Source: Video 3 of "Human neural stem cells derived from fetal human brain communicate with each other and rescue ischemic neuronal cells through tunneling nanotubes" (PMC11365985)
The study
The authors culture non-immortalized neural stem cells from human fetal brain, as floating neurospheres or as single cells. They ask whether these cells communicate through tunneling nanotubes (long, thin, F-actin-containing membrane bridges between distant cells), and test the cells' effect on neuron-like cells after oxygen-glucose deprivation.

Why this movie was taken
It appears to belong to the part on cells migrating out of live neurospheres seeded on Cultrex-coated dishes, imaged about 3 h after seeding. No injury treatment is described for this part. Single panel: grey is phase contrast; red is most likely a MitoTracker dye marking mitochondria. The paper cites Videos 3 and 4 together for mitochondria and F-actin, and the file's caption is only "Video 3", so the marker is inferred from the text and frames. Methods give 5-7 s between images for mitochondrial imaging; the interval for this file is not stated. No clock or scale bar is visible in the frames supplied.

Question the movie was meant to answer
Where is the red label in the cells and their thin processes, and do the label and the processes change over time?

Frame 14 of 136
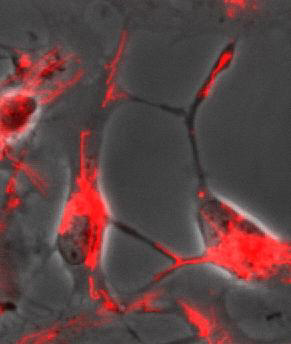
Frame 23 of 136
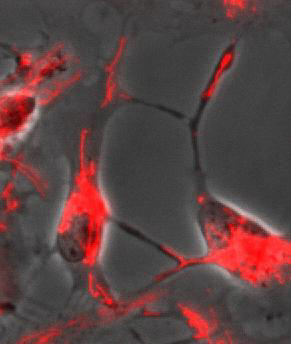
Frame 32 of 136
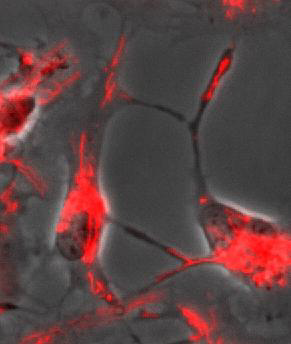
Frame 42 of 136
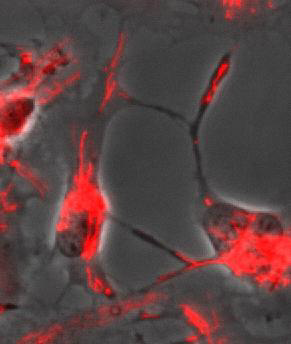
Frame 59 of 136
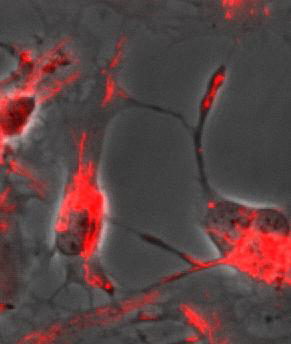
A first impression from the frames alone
A broad contact arm becomes a long, unbroken thin tether as its actin-dense end peels off the neighbour. Seen: the dense end leaves the left cell's margin (frames 14-23) and keeps its spindle shape and its spacing from the mitochondrial thread. Nearly all the new length appears as a thin unlabelled strand, which never breaks and shortens slightly at the end. The notes report that F-actin signal in the strand falls almost to background in the companion recording. Established: nanotubes can form when touching cells separate, and retraction fibres also trail from withdrawing tips. Inference: a bridge could begin as a pulled membrane tether with little actin and gain filaments later or never. A snapshot at a late frame might be scored as a nanotube although it arose by retraction.

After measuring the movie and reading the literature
Retracting stem-cell arm leaves a thin actin-poor thread
When one neural stem cell's arm withdrew from its neighbour, a thin thread linked its tip to the neighbour's edge; in this single case the thread stayed visible while most of its actin stain faded, much as described before for nanotubes that form when touching cells move apart.

What cannot be tested comes first: no membrane dye, no depth and no tracer, so whether the thread is a free or substrate-bound tether, and open or closed, is unknown. So is the cause of the retraction.

Two neural stem cells leaving a neurosphere are joined, at the start, by a thick arm of the right cell that all but reaches the left cell. Its end is dense and free of mitochondria, and Video 4, of which this movie is an exact crop, shows it rich in F-actin. The end backs away: its gap grows from about 1 px to 46 px by frame 76 and holds near 50 px, while the distance from the dense tip to the mitochondrial thread stays at 43-47 px from frame 11. The new length is a thin strand, traceable without a gap in frames 43-133. This is one event in one recording.

The first reader was right in the main, with three corrections. Withdrawal is already in progress at the start, through a narrow neck. The strand does not shorten at the end. It is actin-poor, not actin-free.

F-actin was present in the young strand and then faded: 72% mid-strand in one measurement, with phase contrast about steady, and 78% in another, with phase contrast down 24%. At a fixed distance from the tip the fall is 55%, nearly all before frame 76. Of four strands compared in this field, only this one lost F-actin out of proportion to phase contrast; two kept or gained F-actin, and the upper bridge lost both together. General bleaching is thus a poor explanation, but glow, thinning and a signal of a few grey levels leave real doubt. Depletion of filaments is slightly more likely than not, and only for this strand.

Threads trail from withdrawing processes in two of two independent movies by eye, but only one resembles this tip-to-neighbour thread, and that one is lost; neither has an actin channel.

The paper uses this movie only to show dynamic TNT-like structures with mitochondria and F-actin. The behaviour is known: nanotubes formed as cells move apart lose actin as they elongate, leaving keratin; keratin-only bridges exist; actin comes and goes in tethers pulled from axons. What remains is one example in a new cell type. A useful test would stain such late strands for nestin, F-actin and membrane, and measure their height.

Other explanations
(a) Substrate-attached closed retraction fibre. FOR: cells in the field retract generally, the right cell leaves F-actin dots behind and thin strands appear under the left cell. AGAINST: the strand stays nearly straight and meets the left cell's edge; no z information. About 50%; it changes the name, not the retraction origin.
(b) Pre-existing filopodium or nanotube, merely uncovered. FOR: a short neck at frame 1. AGAINST: nothing thin is seen beside the arm, though the arm could hide it. About 15%.
(c) Bleaching, thinning, defocus or glow explains the F-actin fall. FOR: bleaching of 12-20%; phase contrast falls up to 24% mid-strand and 42% near the left cell; the fall is smaller (-55%) at fixed distance from the tip; the distal upper bridge loses 58% F-actin along with 52% phase by apparent thinning. AGAINST: mid-strand F-actin falls about three times more than phase by the less favourable measure, and two other strands keep F-actin. About 40% for a major share.
(d) Light- or dye-induced retraction as trigger. Plausible; no control. About 40%.
(e) Open, cargo-carrying nanotube. No mitochondrial signal enters the strand; continuity untested. Below 10%.

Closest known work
NEAREST: PMC6627088 (opened by keyword passages), a review: type II TNTs grow as neighbouring cells move apart; in RT4 and T24 urothelial lines some actin is present at the very start, and as the tube elongates 'the actin gradually disappears and only cytokeratin filaments remain' (its ref. 11, not opened). Same: origin by separation and actin fading. Differs: urothelial cells and keratin. Left as new: one example in human neural stem cells, with both channels followed on the same strand.
PMC9806176 (opened by passages): TNTs positive only for cytokeratin and negative for F-actin; cites TNTs surviving actin drugs. Differs: fixed urothelial cells.
PMC13237313 (opened by passages): review naming cell dislodgement as one of two formation modes.
PMC13578904 (opened by passages): in tethers pulled from axons, actin grows and retracts in cycles and can leave 'hardly any detectable intensity' toward the tip. Differs: optical-trap pulling.
PMC10711657 (not opened; abstract): actin-driven outward extension, the opposite route.

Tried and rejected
Phase threshold for the tip locked onto the strand or the neighbour's edge, so F-actin half-maximum was used (a check versus 13, 37). A window near the left margin mixes in cell glow and halo; reported but not used for the main claim. Videos 1 and 2 opened as repeats, rejected as the same recording. Late shortening tested and rejected. Generality of F-actin fading tested on three other strands in the field and not found. My earlier wording that phase contrast was unchanged, and that fading continues after elongation stops, is narrowed: a check gives a 24% phase fall, and near the tip F-actin is almost flat after frame 76.

